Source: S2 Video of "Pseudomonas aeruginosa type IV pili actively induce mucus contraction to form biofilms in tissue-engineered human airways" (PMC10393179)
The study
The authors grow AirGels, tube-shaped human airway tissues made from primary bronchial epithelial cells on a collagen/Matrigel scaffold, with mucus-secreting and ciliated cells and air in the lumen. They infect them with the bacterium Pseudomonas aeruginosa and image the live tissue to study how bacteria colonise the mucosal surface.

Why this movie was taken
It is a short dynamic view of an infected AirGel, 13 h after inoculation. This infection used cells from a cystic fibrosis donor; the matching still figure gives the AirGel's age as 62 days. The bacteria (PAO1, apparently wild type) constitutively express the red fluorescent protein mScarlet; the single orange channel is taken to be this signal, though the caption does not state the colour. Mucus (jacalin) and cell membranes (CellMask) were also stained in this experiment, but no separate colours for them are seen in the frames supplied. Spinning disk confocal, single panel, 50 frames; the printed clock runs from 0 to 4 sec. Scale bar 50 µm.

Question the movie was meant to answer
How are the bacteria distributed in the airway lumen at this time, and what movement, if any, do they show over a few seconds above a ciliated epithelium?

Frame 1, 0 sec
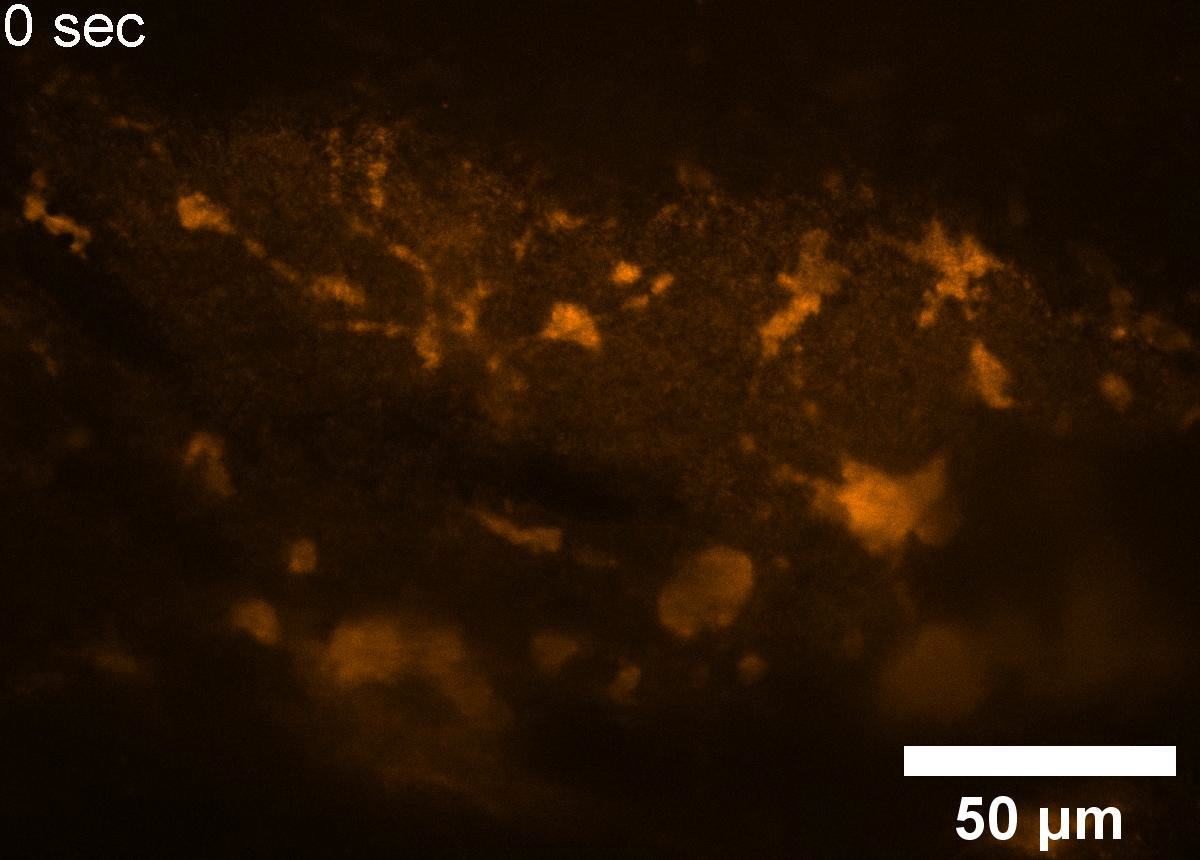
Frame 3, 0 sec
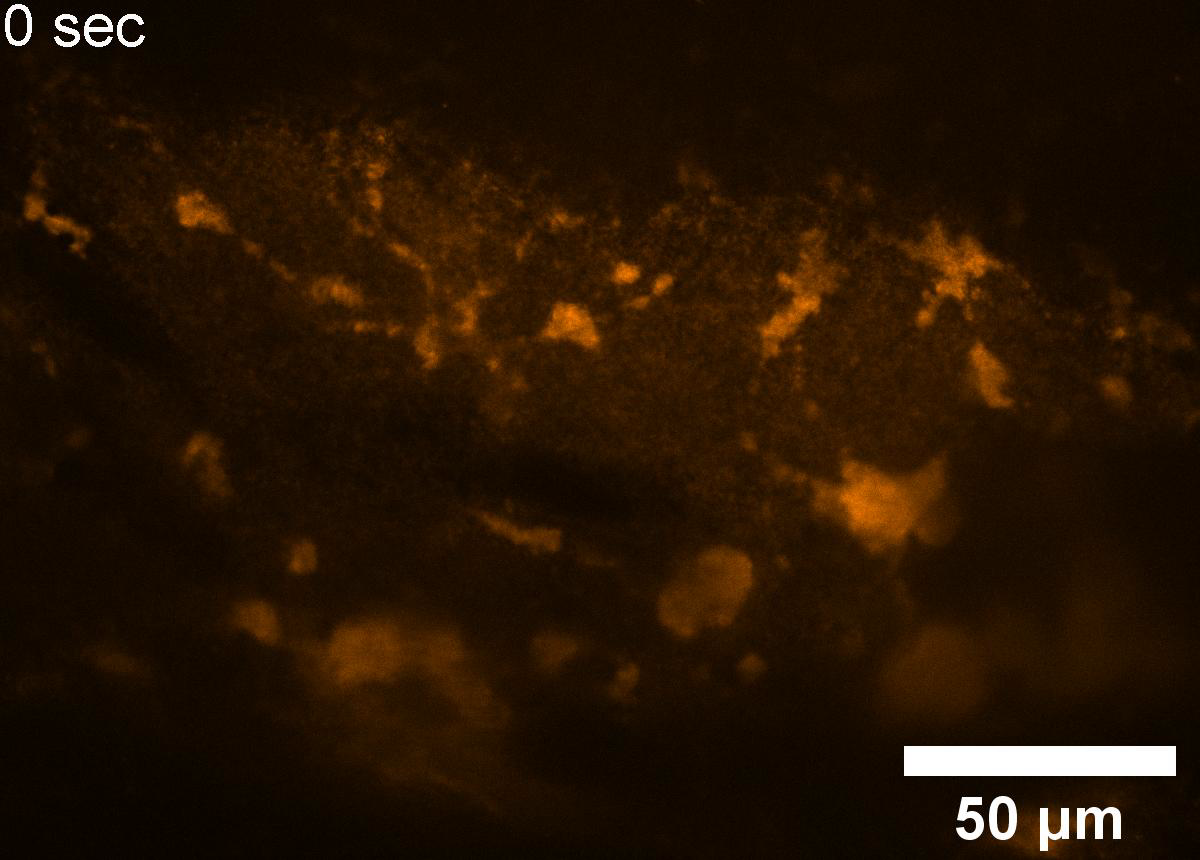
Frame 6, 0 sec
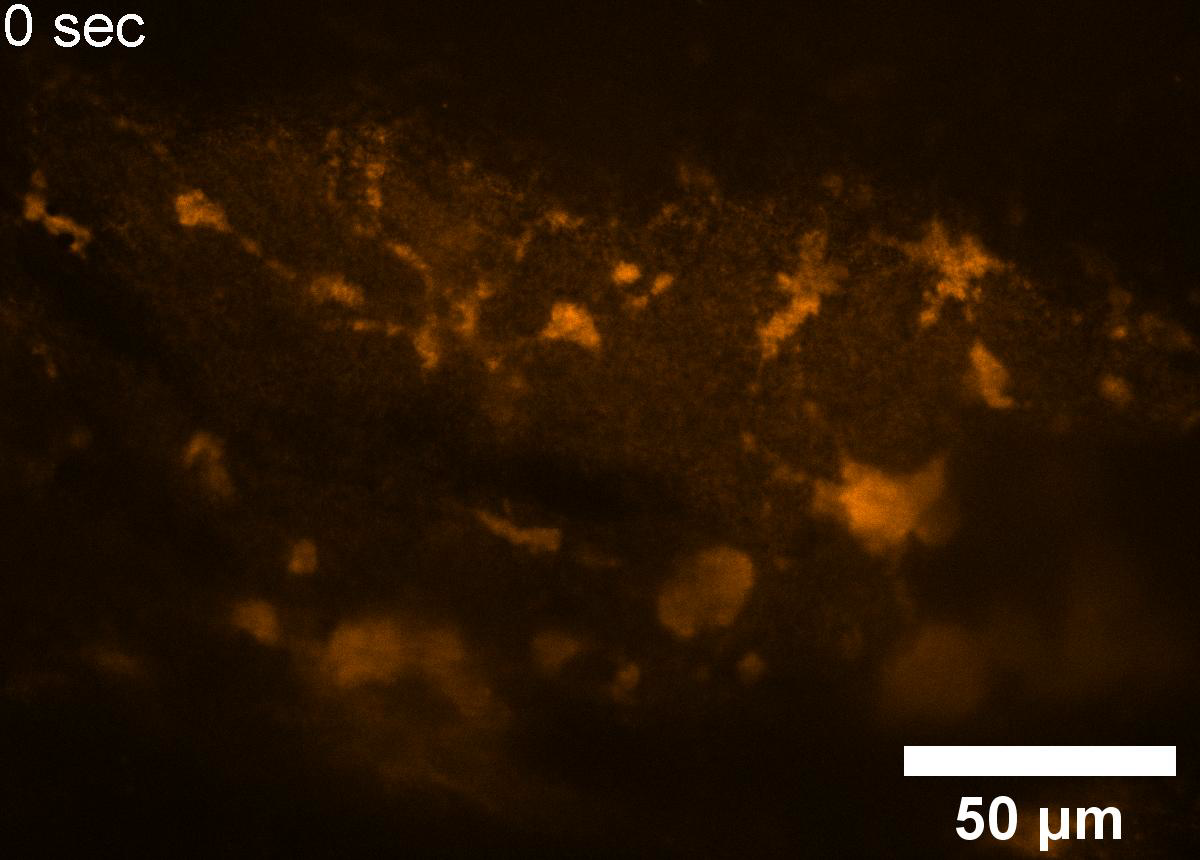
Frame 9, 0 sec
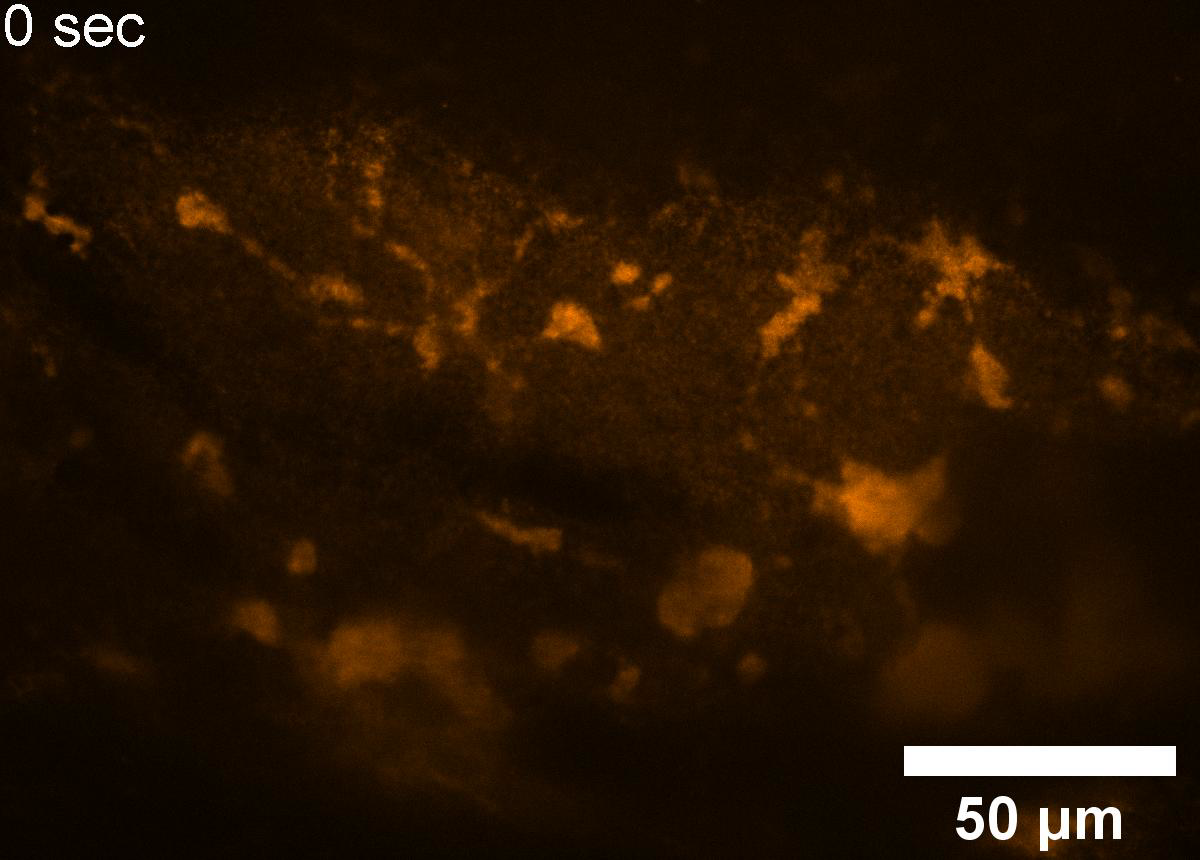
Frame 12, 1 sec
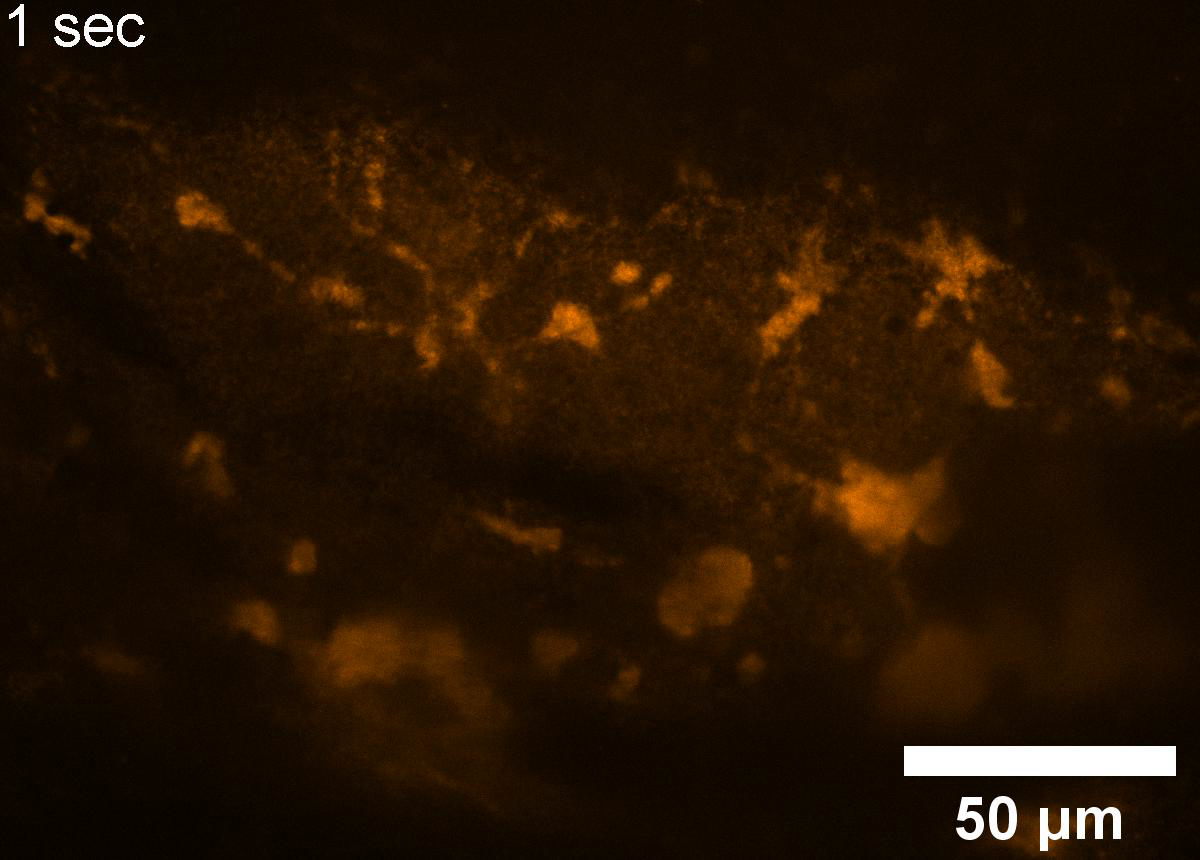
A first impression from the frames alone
A bacteria-lined chain is shaken rhythmically and recoils elastically with no net transport. Seen: the rounded cluster moves out and back by about 0.25-0.7 µm every 3-4 frames throughout, while the angular mass stays within about 0.1 µm and no cluster advances in about 4.9 s. This excludes vibration of the whole sample. Inference: cilia below are probably still beating, and the material carrying the bacteria gives and recoils but stays anchored. Retention here would then come from tethering, not from ciliary arrest. It also suggests the chain is a suspended fibre rather than bacteria lying in a fixed groove between cells. The apparent rate of about 3 per second may be aliased at about 10 frames per second.

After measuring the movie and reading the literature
Beating cilia shake bacterial clusters without clearing them
In one infected lab-grown airway, 7 of 20 tracked bacterial objects jiggle to and fro rhythmically and none advances at anything like normal clearance speed over five seconds; the authors' own caption already says beating cilia shake the biofilms without clearing them.

What cannot be tested comes first. This movie has no ciliary label, no ciliary block, no fast filming and no mucus dye on the chain. Cause and tethering are therefore inferred, from one field of one AirGel.

The motion itself is real. The rounded end cluster moves to and fro throughout, with a median step of 0.295 um and a range of 0.90 um by the printed bar, while the angular mass stays within 0.05 um. Injected motion was recovered with slope 1.01 and two other trackers agreed. Its rhythm repeats in both halves of the clip, at 2.9 and 2.8 Hz.

It is not unique to that cluster, nor general. Seven of 20 tracked objects, including all three chain clusters tested, have a rhythm that survives correction and repeats between halves. Thirteen do not, and one of those moves without a clear rhythm. The rates differ locally, at 1.0, about 3 and 3.6 Hz, beside nearly still objects. That excludes stage vibration and argues against one pump or air movement. Patches of beating cilia fit, and real cilia in the uninfected movie also differ patch to patch. At 10 frames per second a ciliary rate of 14-17 Hz is aliased, so the agreement in rate is weak evidence. The outward and return strokes are not resolved, so 'elastic recoil' is not shown.

'No net transport' must be narrowed. Seventeen of 20 objects show no drift and three do, the clearest at about 0.04 um/s. No drift bound exceeds 0.114 um/s, or 0.33 after scale correction, well below the AirGel clearance median of 1.6 um/s. Slow mucus movement such as the 11-20 um in 30 min in S7 would be invisible here. A suspended fibre and separate clusters on one ciliary patch fit equally well.

The movie's scale bar appears wrong. Six landmarks match Fig 3a, and the two bars disagree 2.9-fold. Methods and S7 favour the figure, making the true range about 2.6 um. The chain lies outside the figure inset.

The paper already states the conclusion in its text and in the caption: beating cilia shake the biofilms but do not clear them. Elastic tethering of mucus is known from CF pigs (PMC9060506). Only the numbers, the local rates and the scale-bar conflict are added here.

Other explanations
1. Whole-sample or stage vibration: excluded by the still angular mass and different local peaks. About 1%.
2. Compression or tracking noise: excluded for the 7 objects by injection, two other trackers (end cluster and column), shuffling and split halves. Under 1%.
3. Bacterial pili or swimming moving clusters: unlikely; all 3 chain clusters share one peak, and bead 2 follows the end cluster (r 0.80, block phases -3 to 25 degrees). No motility mutant filmed fast. About 5%.
4. Air or liquid oscillation in the lumen: would tend to give one frequency; several are seen. About 5%. Remainder, about 4%, unknown.
5. Suspended fibre versus separate clusters on one ciliary patch or in a furrow: not separable, about 50:50. The phase difference of 43 degrees along the chain has no usable sign because of aliasing, and an off-chain column shares the peak.
6. Slow transport instead of anchoring: not excluded. S7 mucus registers about 20 and 11 um in 30 min, which is 0.05 um or less in 5 s.

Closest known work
PMC10393179 (source; passages and figures opened) is the nearest: same movie, same finding, same cause. Left as new: only the numbers, the local differences in rate and the scale-bar conflict.
PMC9060506 (passages opened): nearest outside paper. CF pig microdisks advance then abruptly recoil because elastic mucus strands stay attached to gland ducts. Same idea of elastic tethering; differs in scale (cm, minutes), gland strands, no bacteria, and a TCEP test that freed the strands.
PMC8620232 (passages opened): mucus bundles move intermittently by attachment and detachment and are immobile in newborn CF piglets; no ciliary-rate shaking in the passages read.
PMC13345036 (one passage opened): model of strand tethering delaying transport.
PMC5596833 (search abstract only): goblet-cell MUC5AC suggested to anchor bundles.

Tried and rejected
Whole-frame drift, splicing, bleaching and tracker bias: tested and rejected. Field-wide frequency domains: not claimed; the intensity-spectrum map was mostly low-bin noise outside isolated patches. Right-hand spot p915 as a separate frequency: dropped, p 0.0067 fails correction. Travelling wave along the chain: not claimed; clump 3's correlation (0.58) barely exceeds its circular-shift maximum (0.56), and the junction, upper strand and column do not exceed theirs. Failed scripts: 18 (rerun as 24), the S7 part of 24 (redone in 30), 35 (rerun as 37). Absolute S1 frequency was not computed, as its frame rate was not established.

